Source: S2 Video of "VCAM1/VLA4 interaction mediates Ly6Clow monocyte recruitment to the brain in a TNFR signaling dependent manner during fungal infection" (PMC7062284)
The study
The authors use intravital microscopy through a small craniotomy in living, anaesthetised mice to watch monocytes in the blood vessels of the brain surface, without infection and after intravenous infection with the fungus Cryptococcus neoformans, and test which molecules affect their recruitment.

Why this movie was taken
It is part of the baseline description in naive (uninfected) mice. The mouse is CX3CR1gfp/+, so GFP (green) reports cells expressing CX3CR1, in the blood predominantly monocytes. The green channel also picks up tissue autofluorescence. Single panel, showing a postcapillary venule, the wide dark band running across the field. A white arrow labelled "Blood flow" points to the right; a red arrow marks one GFP+ cell inside the vessel. The printed clock runs from 0 to 01:21.898 (read as min:s, about 82 s) over 133 frames, so about 0.6 s per frame; the methods state 1 frame per second. A scale bar is drawn without a value; the matching still figure gives 10 µm.

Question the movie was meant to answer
What does the marked GFP+ cell do inside the venule of an uninfected mouse during the recording?

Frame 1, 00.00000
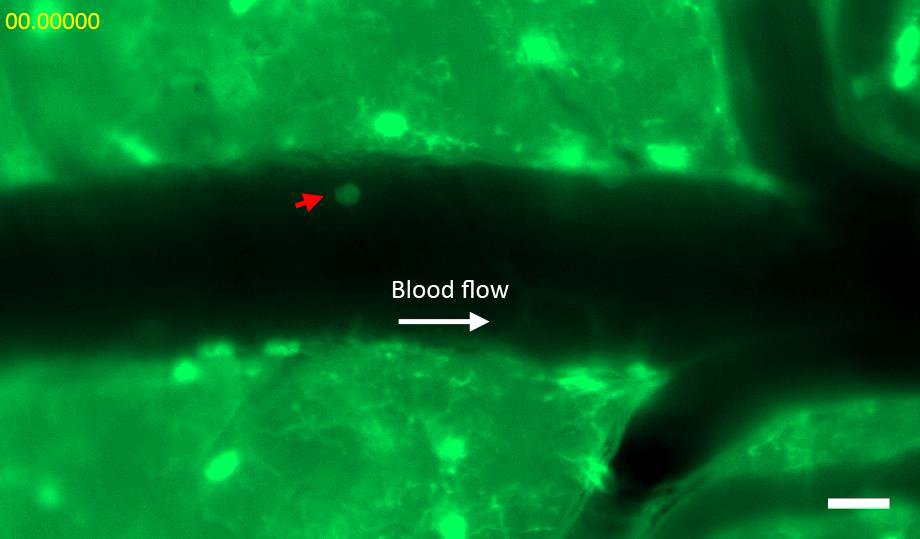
A postcapillary venule drains blood across the brain surface, and its endothelium is where circulating leukocytes usually meet the vessel wall. Because the mouse carries GFP at the CX3CR1 locus, the reporter marks monocytes in the blood. It also marks resident cells outside: the bright bodies with fine branching processes in the tissue are probably microglia, and those along the wall may be perivascular or meningeal macrophages. The diffuse tissue signal includes autofluorescence, while the unlabelled blood leaves the lumen dark.

In other vascular beds, selectins and their ligands let leukocytes tether and roll; integrins then support firm arrest or crawling, and patrolling monocytes survey resting endothelium. Without infection, there is no fungal stimulus for recruitment, so the recording asks what baseline contact looks like.

At the start, one round, dimly GFP-positive cell, presumably a monocyte, lies inside the lumen close to one wall, with no visible protrusion or flattening. Its compact outline, rather than a streak along the flow, suggests that it is moving much more slowly than free-flowing blood, probably through endothelial contact. A single frame cannot separate rolling, crawling and arrest; its displacement relative to the fixed tissue cells will.

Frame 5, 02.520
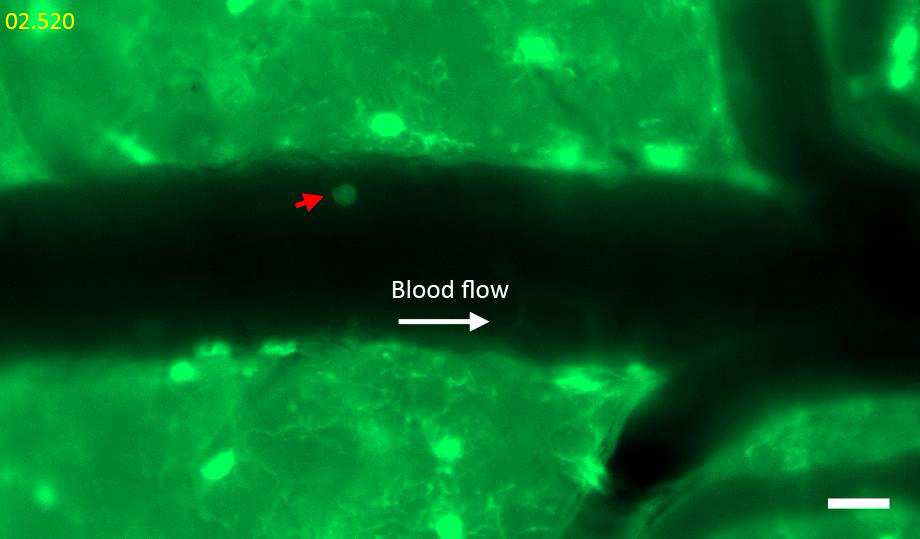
The monocyte is holding its place against the flow, which strengthens the case for endothelial adhesion. Over about 2.5 s it keeps pace with the surrounding tissue cells: all shift together slightly upstream, as the brain moves under the objective, leaving no clear displacement of the monocyte relative to the wall. It also stays round, with no visible spreading or leading edge.

A freely carried cell would already have left the field, and typical selectin-mediated rolling, at micrometres per second or more in other venules, should have produced a visible step downstream. Bonds to the endothelium are therefore probably balancing the drag of the blood. Integrins are plausible candidates, but the GFP reporter does not show which molecules hold the cell. The interval is too short to tell stable arrest from a pause or from slow crawling, which at patrolling speeds reported elsewhere would cover only a fraction of a micrometre here.

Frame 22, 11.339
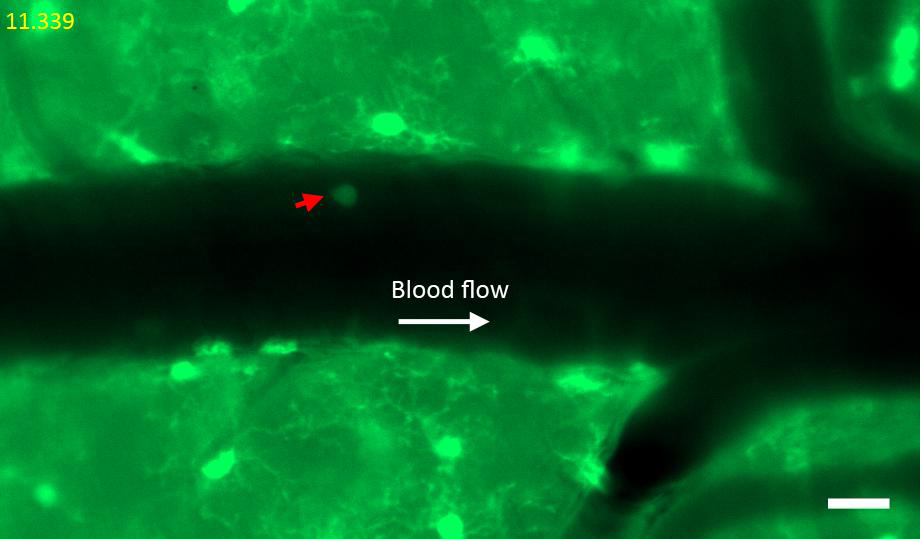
The monocyte remains held on the endothelium, now for about 11 s in total. Set against the neighbouring tissue cells, it has shifted inward, away from the nearer wall, by only about a twentieth of its diameter, and none of that is downstream. Steady patrolling at the roughly 10 µm per minute reported in other microvessels (PMC5742122) would have carried it about 1.5 µm during this interval, several times what it has covered even if the scale bar is 10 µm. Rolling is ruled out, brisk patrolling is unlikely, and a much slower crawl remains possible.

Its outline varies only slightly and without a lasting trend, so there is no clear sign of the spreading or polarisation that can precede crawling or exit from the vessel. Adhesive bonds are probably resisting drag with little detectable change in cell shape. Such contact in an uninfected mouse shows that brain endothelium can at least briefly hold a monocyte; whether it lets go again remains open.

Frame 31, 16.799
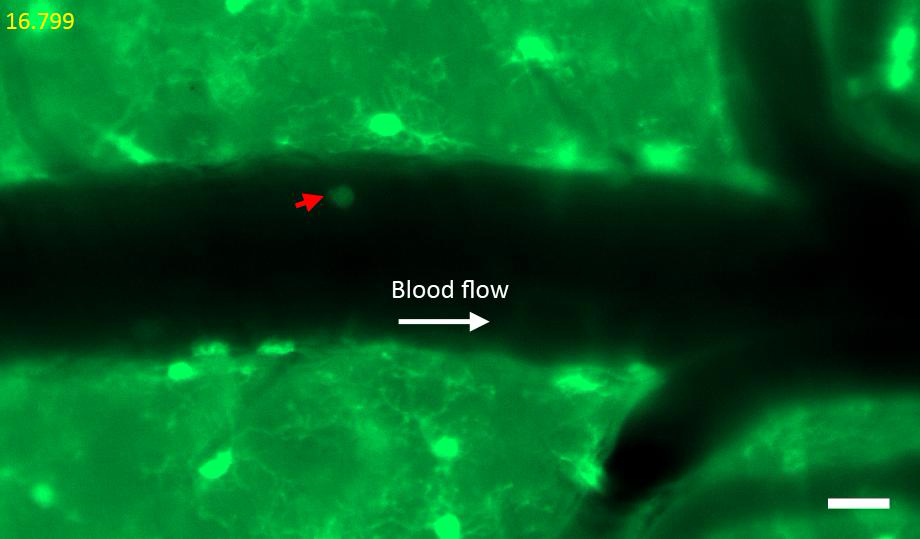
The monocyte stays attached to the venular endothelium, so its contact has now outlasted about 17 s of blood flow. The cell, the microglia-like cells and the vessel wall all shift upstream together, so that motion belongs to the brain. What is left over belongs to the cell: it is now nearly a tenth of its diameter further from the nearer wall than at the start. The movement is across the flow, which drag alone would not produce, so a very slow crawl is a candidate. It remains round; a slight point on its upstream edge lies against the printed arrow and cannot be judged.

Single selectin bonds under load typically last a second or less in other studies, so a hold this long probably depends on many bonds sharing the drag, or on longer-lived integrin bonds. The movie cannot distinguish these. Steady crawling at the usual patrolling speed would by now have carried the cell nearly 3 µm, far more than it has moved. Intravital studies often require 20 to 30 s of attachment before calling a leukocyte firmly adherent, so a transient hold remains possible.

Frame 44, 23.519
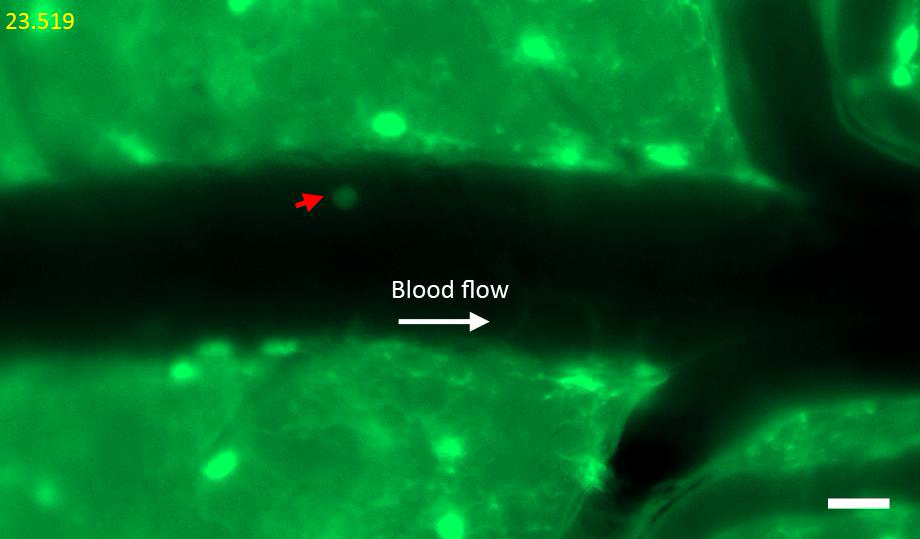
The monocyte keeps its hold on the venular endothelium, bringing the observed contact to about 23.5 s, and it is now creeping slowly across the vessel wall. Its small downstream shift is matched by the microglia-like cells beside the venule, so pulsing of the brain explains that part better than rolling. Its distance from the nearer wall keeps growing, however, to about 0.15 of its diameter since the start. The cell stays round, with no sign of spreading. The fine microglial processes that fade on one side of the vessel and sharpen on the other reflect a change in focus, not retraction or growth.

One caution on the earlier distances: if the bar were 10 µm, this cell would be only about 4 µm across, small for a monocyte, so the bar may represent more. Even at twice that length, patrolling at 10 µm per minute would have moved it about half its diameter by now, roughly three times what it has covered. Sustained adhesion with very slow crawling fits best, although a change in depth could contribute to so small a shift.

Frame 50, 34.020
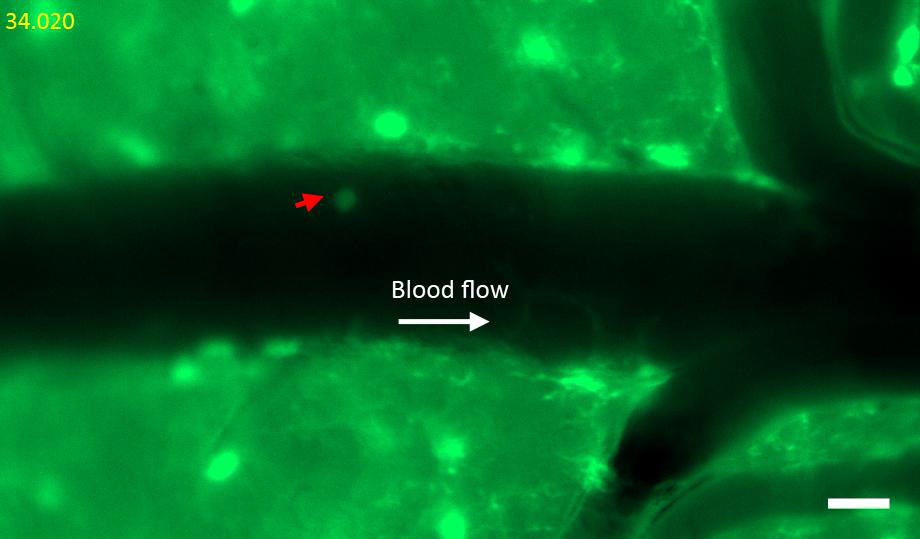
The monocyte has now stayed on the venular endothelium for 34 s, long enough to count as firmly adherent by the 20 to 30 s criteria commonly used, so a brief tether no longer explains its behaviour. Firm attachment has not meant a fixed position. Relative to the neighbouring tissue cells, the monocyte has moved a further tenth of its diameter, about a quarter in all, inward and slightly upstream. Drag would push it the other way, so slow crawling is becoming the better explanation. The clock skips about 5.5 s just before this frame, but a cell of similar size and brightness lies on the same slow path afterwards, which makes release and replacement very unlikely.

The cell remains compact, without an obvious leading edge. In other venules, chemokine-activated integrins commonly support firm arrest, often followed by spreading and crawling. In healthy vessels patrolling monocytes can crawl while appearing round (PMC8485030), so a round outline does not argue against movement here. Without infection, this is adhesion at baseline; whether it is permanent remains open.

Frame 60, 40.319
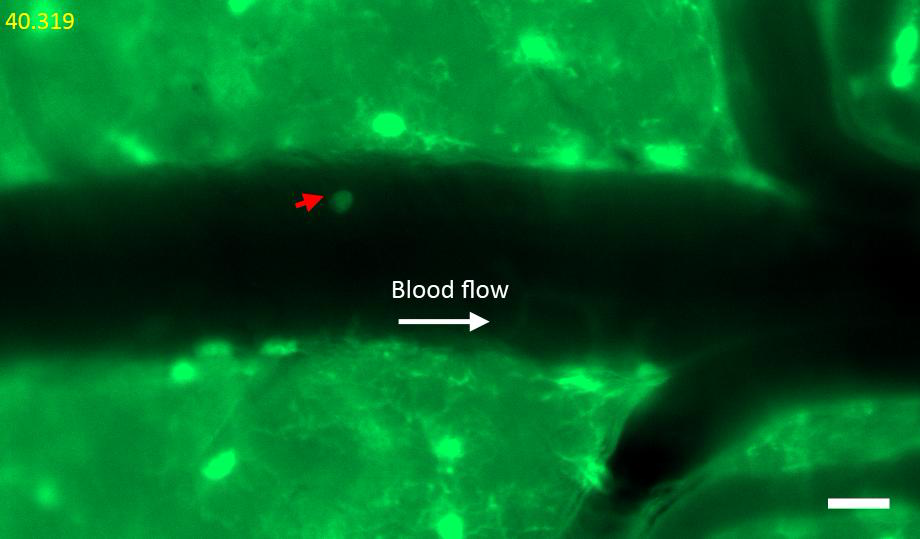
The monocyte stays firmly adherent to the venular endothelium, with contact now lasting just over 40 s, and continues to creep along it. Its small upstream shift is largely shared by the microglia-like cells on both sides of the venule. The remainder, just under a tenth of a cell diameter, again points inward and slightly upstream, and the total since the start is now about a third of its diameter. The nearby wall itself has not changed position relative to the tissue, so the vessel is neither widening nor narrowing here.

The cell looks slightly oval and crisper, with a faint bulge on its inward and upstream side, the side toward which it is moving. Nearby microglial processes sharpen too, so focus may reveal the bulge, but its direction suits early polarisation.

In inflamed brain venules, monocytes can bind endothelial VCAM-1 through the integrin VLA-4, but resting brain endothelium usually displays little VCAM-1. In uninflamed vessels elsewhere, patrolling depends on LFA-1 binding ICAM-1 and ICAM-2 (PMC5742122). Such bonds, made at the front and released behind, could plausibly move this cell; GFP cannot reveal which are used.

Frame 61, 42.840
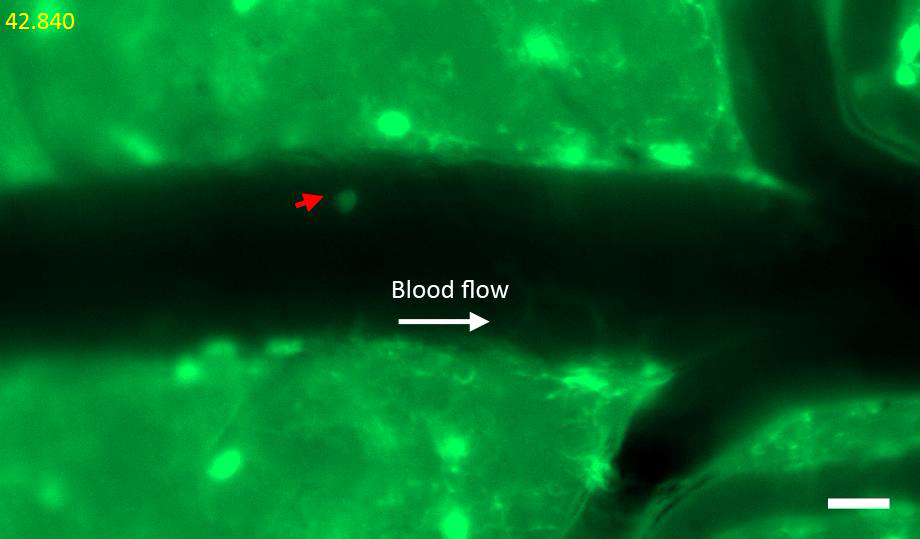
The monocyte remains firmly adherent, extending its observed contact with the venular endothelium to nearly 43 s. It shifts slightly downstream, but the microglia-like cells on both sides of the venule shift by the same amount, so the brain carries cell and vessel together, and there is no slip along the wall. The slow inward creep adds only a little, reaching about 0.35 of the cell's diameter. The cell looks slightly dimmer and its oval outline is less distinct, while nearby microglial processes also soften, so focus affects how clearly its shape can be read.

No other clear GFP-positive cell is held beside it in this stretch of venule, although fast-flowing cells could be too blurred to detect. A very faint, fixed patch lies near the opposite wall, upstream, and could be an out-of-focus cell or a perivascular macrophage. In inflamed venules, activated endothelium typically holds many leukocytes at once. So few adherent cells fit a largely quiet endothelium with few adhesive sites, or a monocyte that happened to have active integrins; one cell cannot separate these possibilities.

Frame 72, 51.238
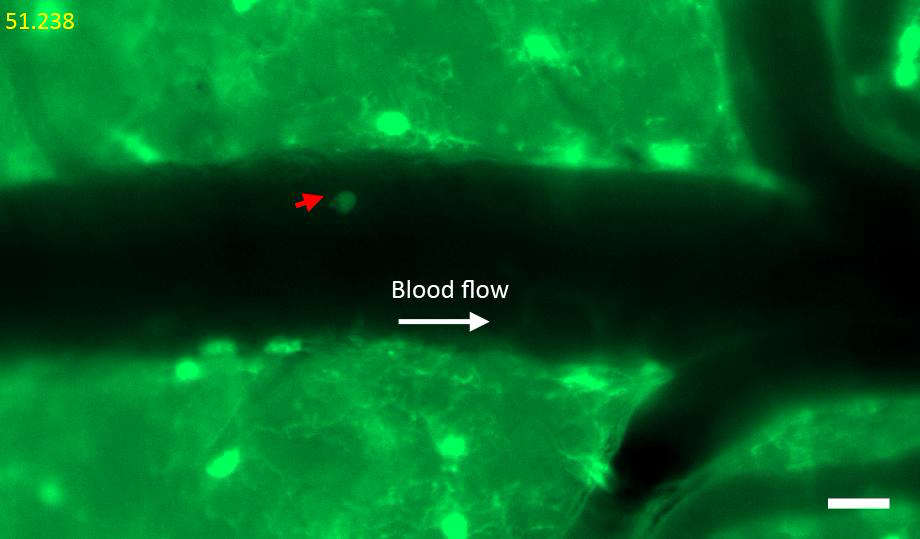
The monocyte is still attached to the venular endothelium at about 51 s, and it is crawling very slowly. It has moved another tenth of its diameter or slightly less since the last view, about 0.43 of a diameter in all, inward and upstream relative to the microglia-like cells, with no slip downstream. Steady patrolling at 10 µm per minute would have carried it about 8.5 µm, more than its own diameter even if the bar represents 20 µm, so the pace is well below that.

The cell sits more than its own diameter inward from the visible side of the lumen, so it is probably attached to the curved wall above or below the blood column. Its path inward would then be a walk around that curve, and its true track could be longer than the flat view shows.

A faint fringe projects from its upstream side, partly in the direction of travel. It could be a small leading protrusion, while a membrane tether is another possibility. The printed arrow lies close to it and microglial processes sharpen at the same moment, so confidence is low.

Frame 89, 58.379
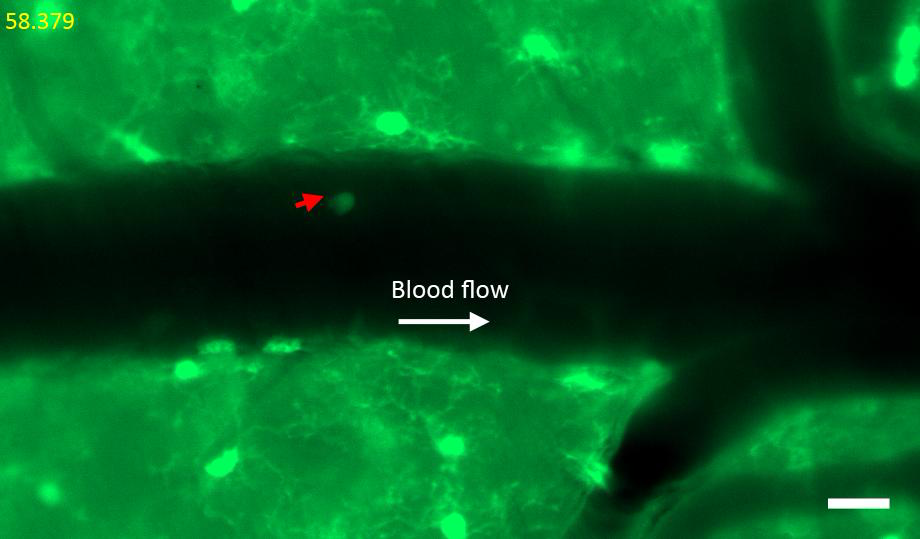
The monocyte stays firmly adherent to the venular endothelium, now for about 58 s, and its crawl has slowed. It and the neighbouring microglia-like cells shift slightly upstream together, so brain motion explains most of the change. The cell adds only about 0.03 of its diameter of its own, with no step downstream. The extension on its upstream side persists through this interval, reaching roughly a third further from the cell's bright centre than the opposite edge does. That persistence suits a protrusion on the advancing side better than a flicker of focus, although the printed arrow beside it limits certainty.

The cell's dimness hints at its identity, but only weakly. In CX3CR1-GFP mice, Ly6C-low monocytes carry more GFP than classical Ly6C-high monocytes (PMC11119841). A dim, slow cell would suit the classical type, but focus and light absorption by blood could also dim it, and the movie has no Ly6C label. Whichever subset it is, its bonds continue to withstand flow while it changes shape only modestly.

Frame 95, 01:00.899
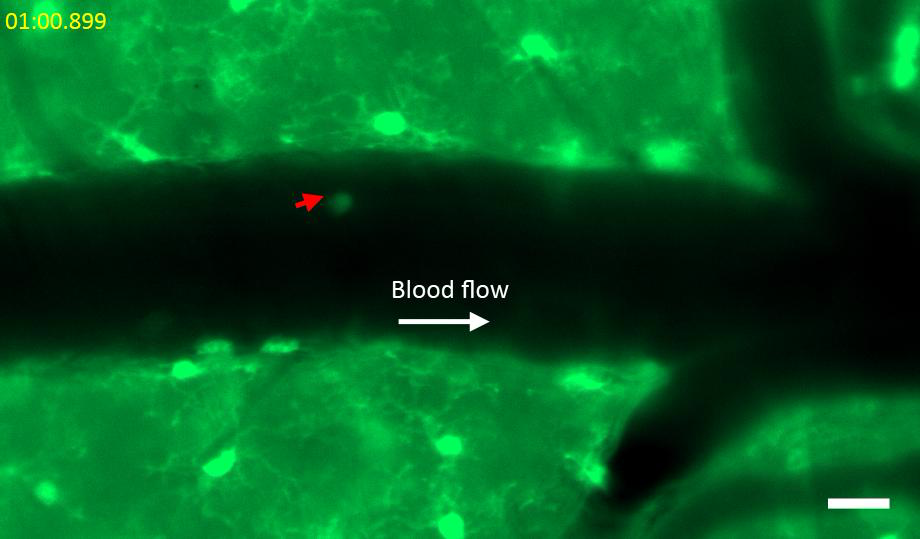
The monocyte stays firmly adherent to the venular endothelium, with contact now lasting about 61 s. It shifts slightly upstream in step with the microglia-like cells on both sides of the venule, so this is brain motion again, and over these 2.5 s its own crawl is too small to measure. Its outline softens, but its upstream and inward side still extends further than the rest, so the asymmetry survives a slight loss of focus.

Attachment that ignores the flow raises another possibility: a cell on the outer face of the vessel would do the same, and could also creep, and widefield imaging cannot resolve that depth. The recording's authors place it inside the vessel, and its dim, compact body differs from the brighter cells along the wall, which modestly favours an adherent blood monocyte. Detachment into the bloodstream would settle the matter, but none occurs here. In other tissues, crossing the endothelium typically takes minutes, so continued attachment does not rule out later exit.

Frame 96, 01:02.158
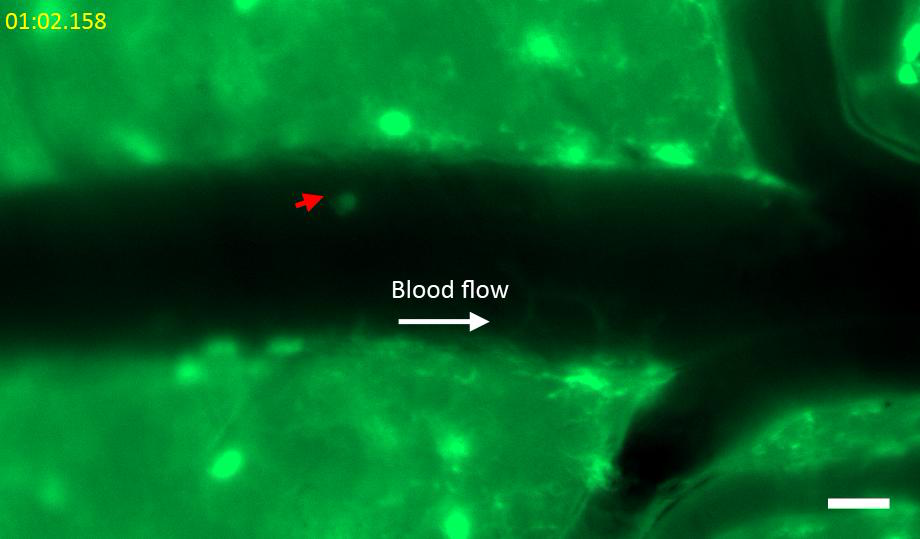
The monocyte stays firmly adherent to the venular endothelium, now for about 62 s. It moves slightly downstream, but the microglia-like cells on both sides of the venule move the same way by a similar or slightly larger amount. The brain is therefore swinging back from its earlier upstream shift, and the cell is not rolling or detaching.

The tissue also moves in depth. Within 1.3 s, fine microglial processes blur along much of the venule, while processes around the downstream branch sharpen and faint curved strands stand out over the lumen. This is far too fast for processes to retract or grow, so the focal plane has moved, probably toward the brain surface. The strands may be fibres or macrophage processes in the overlying vessel wall or meninges.

This sudden refocus is a useful test of the crawl. The monocyte dims and blurs with it, yet its place relative to the tissue changes by no more than about 0.02 of its diameter. A focus change alone therefore does not create the displacement of nearly half a diameter that has built up since the start.

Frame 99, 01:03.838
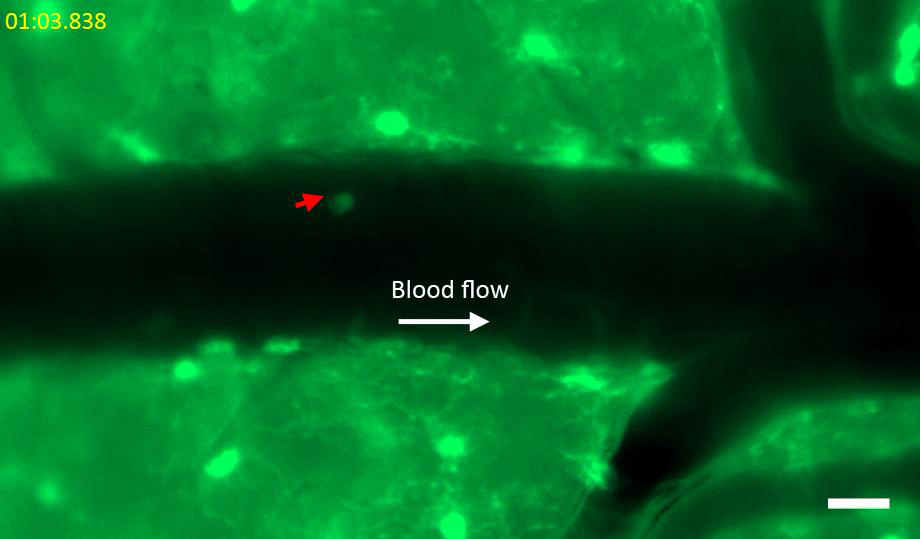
The monocyte stays firmly adherent to the venular endothelium, now for about 64 s. It shifts slightly upstream together with the microglia-like cells on both sides of the venule, so the brain has swung back again, and over this short interval the cell has neither crawled measurably nor slipped along the wall. Breathing and heartbeat probably drive this motion, but the frame rate is too slow to match it to either rhythm.

The focal plane also moves back: microglial processes and the cells along the upstream wall sharpen, while those near the downstream branch soften. The monocyte becomes crisper too.

With better focus, the cell shows two parts: a bright, rounded body and a dimmer skirt on its inward and upstream side. At the start, in equally sharp views, it was nearly round, so this is probably a real change of shape. A thin, dim margin on the side toward which the cell has been creeping resembles the leading edge of a slowly crawling leukocyte, although the movie cannot show what drives it.

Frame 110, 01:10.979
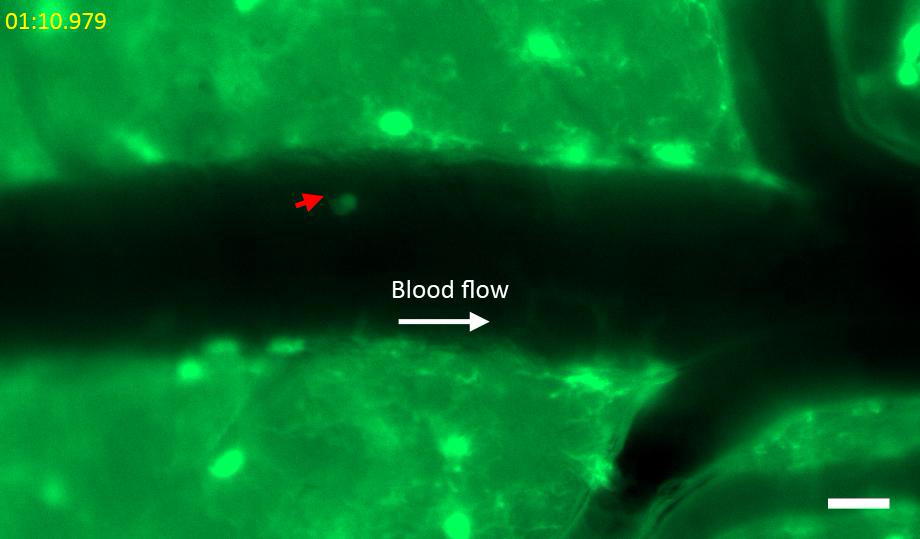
The monocyte stays firmly adherent to the venular endothelium, now for about 71 s, and it has resumed its slow crawl after a slower stretch. The microglia-like cells on both sides of the venule swing slightly downstream, and the monocyte follows them by less. The difference, just under a tenth of its diameter, points against the flow and inward and brings the total to about 0.55 of a diameter, so there is no slip, rolling or release. The dim skirt on its inward and upstream side is now prominent and the cell is visibly longer than it is wide, so it is modestly polarised toward its direction of travel. Microglial processes near the downstream branch sharpen as the focus shifts again, so they are not growing.

The unlabelled lumen does not show how fast the blood flows. The authors mark its direction, and surface venules normally carry brisk flow, so adhesion remains the best explanation for the cell's hold. The force its bonds bear is unknown, however: slow flow near the wall would need fewer or weaker bonds than strong shear.

